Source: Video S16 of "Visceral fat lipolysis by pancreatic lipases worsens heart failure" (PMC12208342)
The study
The authors ask how enzymes leaking from an injured pancreas act on neighbouring fat, and how this relates to heart failure. They use patient data, mice, and live imaging of cultured cells treated with lipases and phospholipases.

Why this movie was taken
It belongs to a stepwise test on 3T3-L1 cells (mouse line differentiated into adipocytes). Here the listed treatment is honeybee venom phospholipase A2 (HbPLA2) alone; companion movies add pancreatic lipase tagged with mCherry. Single merged panel: bright field (grey), LipidTOX Green for neutral lipid in lipid droplets (green), and TO-PRO-3, a dye taken up when the cell membrane is permeable (magenta/purple). The paper does not explain any red signal in this movie; in companion movies red is the mCherry-lipase. Confocal, 20x objective, one frame every 3 min; the printed clock runs 00:00 to 09:30 (h:min). No scale bar.

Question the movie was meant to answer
What happens to the adipocytes' membranes and lipid droplets during exposure to this phospholipase, and when?

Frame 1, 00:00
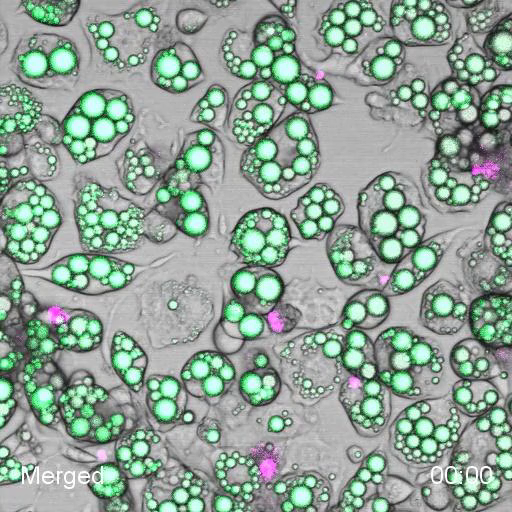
These are 3T3-L1 adipocytes, cells that store triglyceride in droplets, each wrapped in a phospholipid monolayer and coat proteins such as perilipin. The plasma membrane, a phospholipid bilayer, normally separates these stores from enzymes outside. Secreted phospholipase A2 cuts the sn-2 fatty acid from phospholipids, leaving lysophospholipid; it is not a triglyceride lipase. HbPLA2 alone therefore asks whether attacking the phospholipid barrier is enough to make adipocytes leak, and what then becomes of droplets whose core the enzyme should not digest.

At the first time point most adipocytes have intact barriers. Their outlines are sharp, and their nuclei exclude TO-PRO-3, which would brighten on binding nucleic acid if it could enter. The few TO-PRO-3-positive bodies are compact, several lying beside or within darker cell clumps, and are probably nuclei or remnants of cells that died earlier. LipidTOX fills round, well-separated droplets. Some cells hold a few large ones, others many small ones, often ringed around a droplet-free centre that probably contains the nucleus. Flat cells with little lipid are probably incompletely differentiated. This variety gives a baseline for judging later change; the frame shows no widespread phospholipase damage yet, and cannot tell how long the enzyme has been present.

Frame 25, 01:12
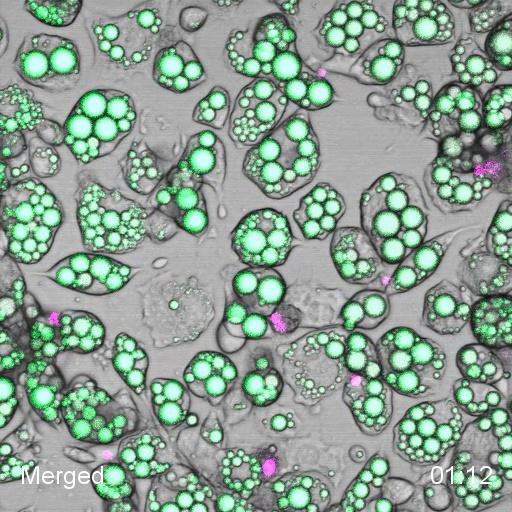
The adipocytes' bodies keep their barrier through this first hour, but some of their thinnest extensions do not hold their shape. Between about 00:24 and 00:36 the long, tapering process of the spindle-shaped adipocyte shortens, leaving a smooth oval body near where its tip had been. Nearby, a thin curved process gives way to a cluster of small vesicles. Thin processes have much membrane for little volume, so lysophospholipids and fatty acids made by HbPLA2 could destabilise them first. Ordinary retraction is just as likely: in this study's separate movie of untreated 3T3-L1 adipocytes, several cells also draw in their spread edges over hours without lysing, so enzyme damage is not needed to explain the change.

No new nuclei take up TO-PRO-3. The bodies already positive at the start stay so, some becoming smaller or losing their diffuse halo, perhaps through nucleic acid loss or a slight focus change. The droplets keep their LipidTOX signal, sizes and arrangement, with no sign of widespread fusion or lipid loss. Any phospholipid cleavage so far has therefore not visibly breached the cell bodies or droplet surfaces.

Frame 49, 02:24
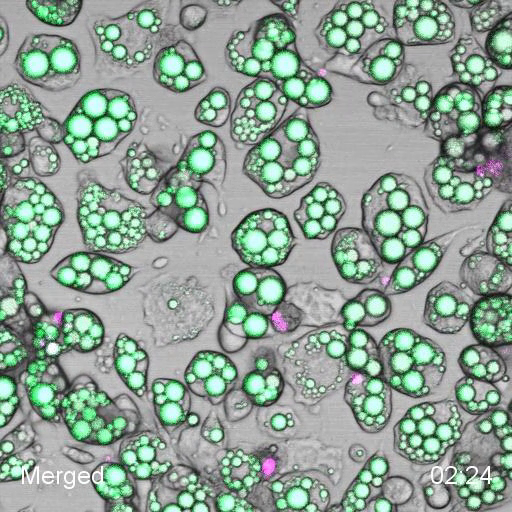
Most adipocytes still hold their barrier past two hours, and the clearest changes are in cells with little lipid and in one crowded clump. A sparsely filled adipocyte draws its spread edge into a rounder, sharply outlined body, leaving small pale fragments beside it, and nearby flat cells look more coarsely folded. Lysophospholipids and fatty acids made by HbPLA2 could be loosening membrane and adhesion here, but ordinary detachment would look similar.

In the clump of adipocytes beside an already TO-PRO-3-positive body, a droplet-sized spot carrying both LipidTOX and TO-PRO-3 signal appears by 01:24 and persists, with fainter TO-PRO-3 specks around it. This may be the first local barrier failure, though dye partitioning into altered lipid or overlap of stacked cells could also explain it; no clear nucleus fills. One older TO-PRO-3-positive body fades almost completely, probably by losing nucleic acid or leaving focus. Elsewhere droplets neither shrink nor fuse, so bulk triglyceride remains stored.

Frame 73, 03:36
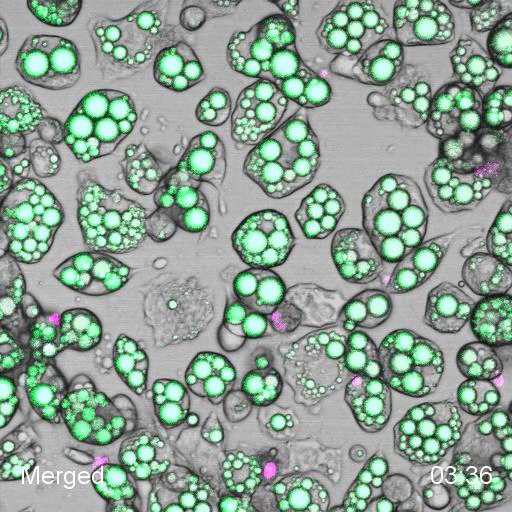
New TO-PRO-3-positive bodies now appear at two isolated sites, while almost all adipocytes keep the dye out. One compact body appears at the field's edge between two droplet-filled cells by 03:00. Another fills within a single 3-minute step, at about 03:03, beside a lipid-rich adipocyte, and both persist. Filling this fast fits dye reaching the nucleic acid of a cell whose bilayer has just opened. The second body lies close to where an older positive body had faded from view by 02:48, but it is larger and slightly displaced, so it could be a fresh death or the same dead remnant moving back into view. Both bodies lie beside adipocytes rather than clearly inside them, so small lipid-poor cells are also possible.

The clump's doubly labelled spot persists, only a little smaller, and no nucleus fills there. Stable labelling of a droplet without a dye-filled nucleus fits dye partitioning into altered lipid, or overlap of stacked cells, better than a local barrier failure.

Near the top, a lipid-laden adipocyte withdraws its tapered extension into a blunt lobe, and a flat cell near the centre gains a sharper, more compact edge. Droplets, even beside the new bodies, keep their size and LipidTOX signal, so HbPLA2 is not visibly mobilising triglyceride.

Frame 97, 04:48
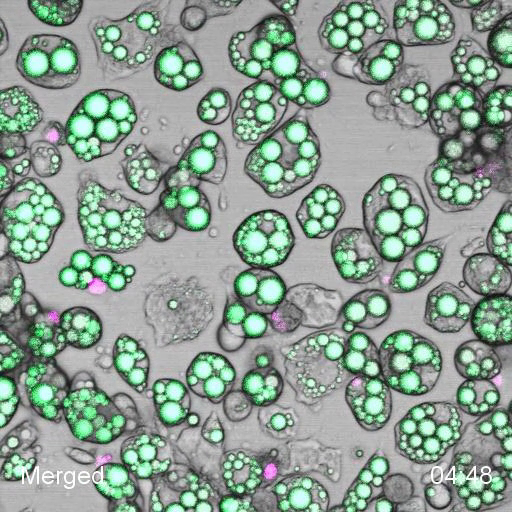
A lipid-laden adipocyte now clearly loses its plasma-membrane barrier. Between 03:54 and 03:57, a single 3-minute step, the spindle-shaped cell's smooth outline collapses to a faint edge that soon disappears, its droplets are left as a bare cluster, and a compact body, almost certainly its nucleus, fills with TO-PRO-3. Losing edge contrast and excluding power together fits a bilayer that opened widely and let cytosol escape. HbPLA2 probably weakened it by building up lysophospholipid and fatty acid, though spontaneous lysis is possible. This appears to be the cell that shortened its process in the first hour, so that retraction may have been early damage or only ordinary retraction.

Its droplets stay round, separate and LipidTOX-bright for the next 48 minutes, probably clustered by residual cytoskeleton or membrane. Membrane rupture therefore exposes the triglyceride without visibly digesting or merging it.

A round, lipid-poor cell also gains a TO-PRO-3-positive nucleus between 04:24 and 04:36. In the clump, the doubly labelled spot loses its TO-PRO-3 signal by 04:48 with no nucleus filled beside it, so it marked no cell death. Neighbours remain sealed, so failure is abrupt within a cell but unsynchronised between cells.

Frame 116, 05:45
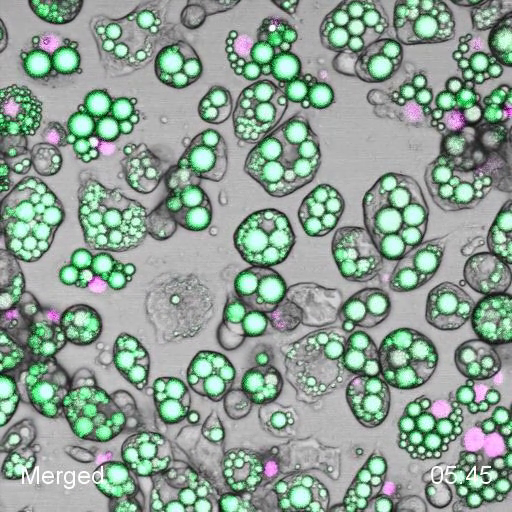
Plasma-membrane failure has changed from isolated deaths to a wave, with roughly ten adipocytes opening in under an hour. In one neighbourhood the failures come in sequence: spread cells open first, exposing two large TO-PRO-3-positive nuclei by 05:09 that fill further by 05:12, and the many-droplet adipocyte beside them holds until about 05:18. In the upper cluster one adipocyte loses its outline by 05:12 while its nucleus is still dark, and the nucleus is filled by 05:18. Further groups follow by 05:36 and 05:45. A small adipocyte beside the first group is sealed at 05:33 and open with a filled nucleus by 05:39. The bilayer therefore opens minutes before dye saturates the DNA. A ring-shaped cell fills at its centre, confirming that its droplet-free space held the nucleus.

HbPLA2 damage has probably accumulated to a threshold that many cells now reach. The local grouping suggests released lysophospholipid or fatty acid may help tip neighbours over, but adjacent sealed cells show this is not uniform.

Exposed droplets gain darker rims, probably because they now border medium instead of cytosol, yet stay separate and LipidTOX-bright.

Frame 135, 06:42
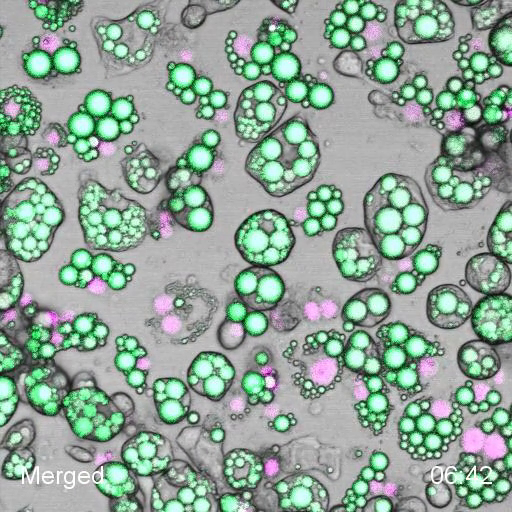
The lysis wave widens, with roughly twenty more adipocytes and poorly differentiated cells losing their plasma-membrane barrier, so HbPLA2 damage is probably reaching threshold across much of the culture. Lipid load does not decide who fails: a flat, nearly droplet-free cell opens by 05:54, exposing two TO-PRO-3-positive nuclei, and another pale flat cell dissolves into a faint residue with two nuclei between 06:12 and 06:24. They may be binucleate or overlapping cells.

Between 06:33 and 06:42 the large ring-shaped cell and a big round adipocyte both rupture, while the droplet-filled cell between them keeps its outline. Contact with a dying neighbour is therefore not sufficient, which limits my earlier idea of local spread. The ring cell's nucleus is broad and diffuse rather than condensed, favouring lytic death over classical apoptosis.

Freed droplets stay clustered, round and LipidTOX-bright, some for the whole interval. The bilayer fails, but stored triglyceride still shows no visible digestion or fusion.

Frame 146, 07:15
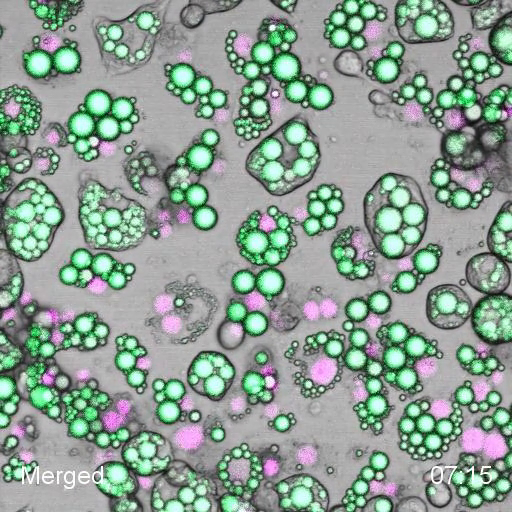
Lysis keeps spreading, with roughly fifteen more adipocytes and flat, lipid-poor cells losing their plasma-membrane barrier in 33 minutes. Each collapse is quick: the two-droplet adipocyte near the centre has lost its outline by 06:48 with its nucleus only faintly TO-PRO-3-positive, and the nucleus is filled by 06:54. This again suggests that the membrane opens first and dye then accumulates on DNA. A large adipocyte in the crowded clump opens by 07:00 beside an intensely labelled, smeared body, perhaps chromatin escaping a damaged nucleus. The smooth lipid-poor body next to it collapses by 07:09.

The droplet-filled cell that outlasted its two ruptured neighbours has now failed too, so contact may hasten death, or each cell may simply reach its own threshold of HbPLA2 damage. Several large, lipid-rich adipocytes remain sealed, so resistance still varies.

Freed droplets shift as their cell envelope disappears but remain round and LipidTOX-bright, with no clear shrinkage or fusion.

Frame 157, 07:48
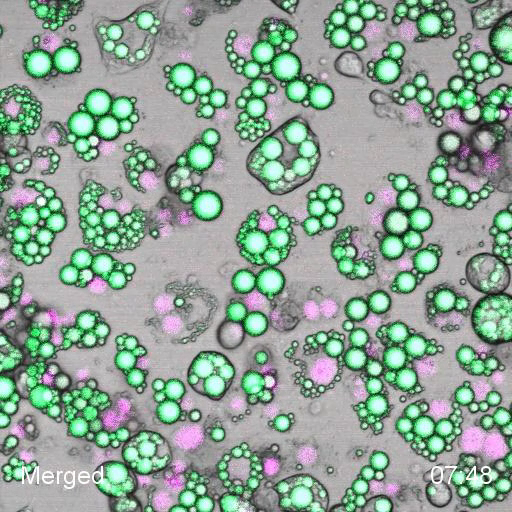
The lysis wave now takes several of the large, lipid-rich adipocytes that had resisted, so a big triglyceride store only accompanied delay, not protection. The large multi-droplet cell right of centre is a thin ghost outline around displaced droplets at 07:21 and has no outline by 07:27. The large oval cell at the left edge opens between 07:21 and 07:27. Its lobed neighbour thins its edge by 07:36, then shows two TO-PRO-3-positive bodies by 07:48, again with the barrier failing before the DNA fills. The angular central adipocyte and several round ones remain sealed.

Droplet stability now has its first clear exception. Two touching droplets freed by an earlier lysis become one larger droplet between 07:30 and 07:36, with about the diameter expected from their combined volume. This looks like coalescence rather than triglyceride digestion. HbPLA2 may have thinned their phospholipid monolayer; in other cells, phosphatidylcholine shortage promotes such merging. Most exposed droplets still stay separate and LipidTOX-bright, so surface failure lags far behind plasma-membrane failure.

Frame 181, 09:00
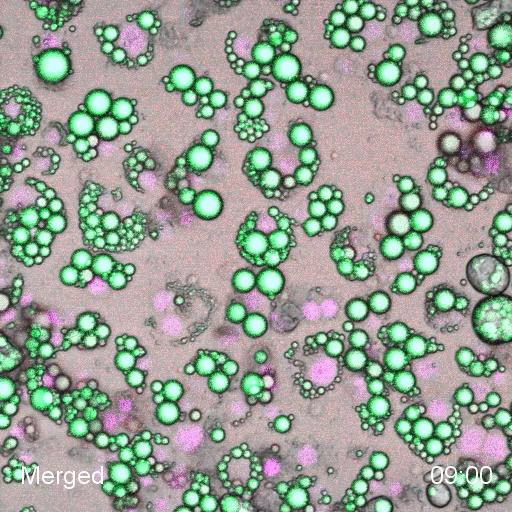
The lysis wave is running out of intact cells, as most of the remaining resistant adipocytes now lose their plasma-membrane barrier. The angular central adipocyte opens between 07:48 and 08:00, exposing two TO-PRO-3-positive bodies, probably two nuclei. The spread cell at the upper left follows by 08:24, and the round adipocyte below centre by 08:36. Lipid-poor cells are no safer: the smooth round one beside the central droplets collapses at about 08:30, and the teardrop-shaped one holds until 08:48 and is gone by 09:00, leaving only a weak TO-PRO-3 trace. Two large round cells at the right edge still look sealed. The central cell's TO-PRO-3 signal fades after 08:00, perhaps through DNA loss or bleaching.

A second coalescence occurs: two adjacent freed droplets become one between 08:36 and 08:39, again roughly conserving volume, so fusion recurs but stays rare. Other droplets remain LipidTOX-bright without clear shrinkage. A diffuse signal becomes measurable in the cell-free medium by about 08:06 and keeps rising. It is absent from the cores of large droplets, which persist, whereas in this study's HbPLA2-plus-lipase movie an intense signal fills dead areas as droplets vanish. It is therefore not evidence of lipase, but its source is unexplained.

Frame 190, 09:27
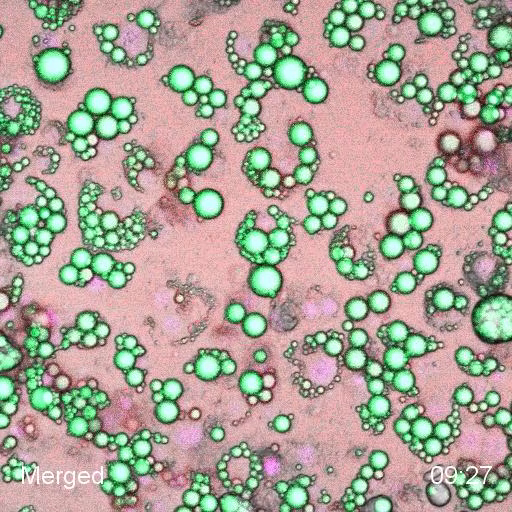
Freed droplets now coalesce more often as the last resistant adipocytes fail. Two touching droplets near the centre become one by 09:06, a neighbouring pair in the upper chain merges by 09:09, and a packed rosette loses a droplet and rearranges by 09:24. A fourth pair in a small cluster below centre also merges. The clearest products look close to the combined volume, so triglyceride is being pooled, not visibly digested. HbPLA2 has probably depleted some phospholipid monolayers enough to let touching droplets fuse, so my earlier "rare" no longer fits, although most contacts still hold.

The upper of the two sealed round cells at the right edge ruptures between 09:12 and 09:18, exposing a TO-PRO-3-positive nucleus among scattered droplets. Its larger neighbour stays sealed, again showing that contact alone does not cause failure.

Exposed nuclei dim in TO-PRO-3 itself, to about half their 09:00 signal, continuing a decline that began before this interval. The rising diffuse background does not explain it, so dead nuclei are probably losing DNA or dye, although bleaching or rescaled display of that marker could look the same. The background still does not identify lipase.

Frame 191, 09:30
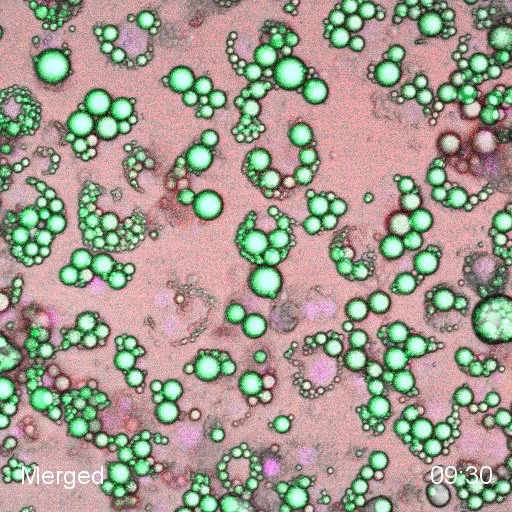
The culture does not visibly change in these last three minutes: no further adipocyte opens, and no freed droplets clearly fuse. The large round adipocyte at the right edge keeps its sharp outline around packed droplets, while its ruptured neighbour remains a TO-PRO-3-positive nucleus in faint debris. Many touching droplets, including pairs of similar size, still stay separate, so contact alone does not cause coalescence. Their remaining monolayer and coat proteins probably still hold them apart.

The end state shows two barriers failing on different timescales. Plasma membranes survived for hours, then collapsed in a wave from about 05:00, consistent with HbPLA2 damage building to a threshold. Droplet surfaces mostly outlasted them, with the first clear fusion after 07:30. Triglyceride is left exposed, partly pooled and still LipidTOX-bright, without visible bulk digestion. In this study's separate untreated adipocyte movie nearly all cells stay sealed for its full 7 hours, so HbPLA2 is the likely cause of the wave. That movie is another field and ends earlier, so some late spontaneous death cannot be excluded, nor can slight lipolysis.

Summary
Adipocytes keep triglyceride behind two phospholipid barriers: the plasma-membrane bilayer and each droplet's coated monolayer. HbPLA2 cuts phospholipids but should not digest the triglyceride core. Until about 03:00 nearly all cells excluded TO-PRO-3, though some retracted processes or rounded up, as untreated cells also do. Isolated deaths followed, including a lipid-laden adipocyte that opened between 03:54 and 03:57. From about 05:06 lysis became a wave, and by 09:30 only a few cells still looked sealed. Each cell failed abruptly: its outline vanished and TO-PRO-3 filled the nucleus, in the same 3-minute step or several minutes later. Neighbours failed at different times, probably as each reached its own threshold of lysophospholipid and fatty acid damage.

Freed droplets usually stayed clustered, round and LipidTOX-positive for hours. From 07:30 some touching droplets coalesced, more often after 09:00, with the clearest products close to the combined volume. Monolayer damage probably allowed this fusion. Triglyceride was therefore exposed and partly pooled, without visible bulk digestion. Dead nuclei lost TO-PRO-3 signal late in the movie, so a dim nucleus at the end does not mean a sealed cell.

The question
During HbPLA2 exposure, adipocyte membranes hold for hours, then rupture, mostly between 05:06 and 09:18. The frame at 03:36 shows nearly all cells sealed; 06:42 and 07:48 show bare droplet clusters beside TO-PRO-3-positive nuclei; 09:30 shows near-complete lysis. Droplets survive this rupture with their LipidTOX signal, but some later coalesce, as in the upper-left two-droplet cell, whose separate droplets at 07:48 are one by 09:30.

The movie answers what happens and when clearly. On cause, the study's separate untreated adipocyte movie shows nearly all cells sealed for 7 hours, a time by which this culture is well into its lysis wave, so HbPLA2 very probably drives it. That movie is another field and stops at 7 hours, so it cannot test the last deaths or the droplet fusion. Slight lipolysis could be missed. The diffuse signal that rises in the medium from about 08:00 remains unexplained.

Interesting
1. Several flat, lipid-poor cells became rounder and sharper-edged by 03:36, hours before the wave. Untreated cells in the companion movie also round up without lysing, so this is probably not specific to HbPLA2 and may be cortical contraction or loss of adhesion in culture. I am fairly sure of the shape change, but unsure whether the enzyme speeds it. Counting rounding cells, with cell volume and actin imaged, under active or catalytically dead HbPLA2 would tell.

2. Droplets kept their cellular arrangement long after lysis; one ring still surrounded its former nuclear space at 09:30. Residual cytoskeleton may hold them: in human adipogenic cells, vimentin forms cages around droplets, with perilipin as the link (PMC3938729). Droplet–droplet adhesion is an alternative. The persistence is clear; the tether is a guess. Labelling vimentin and membranes, then disrupting each or applying gentle flow, would test it.

3. Coalescence lagged behind lysis and was selective: some pairs merged while similar neighbours stayed apart. Phosphatidylcholine or coat protein loss may differ between droplets; in other cells, maintaining phosphatidylcholine synthesis prevents droplet coalescence (PMC10866454). I am confident about fusion, moderately about its cause. Digitonin lysis without HbPLA2 would test whether exposure alone suffices; perilipin imaging, surface lipidomics and phosphatidylcholine supplementation would test the mechanism.

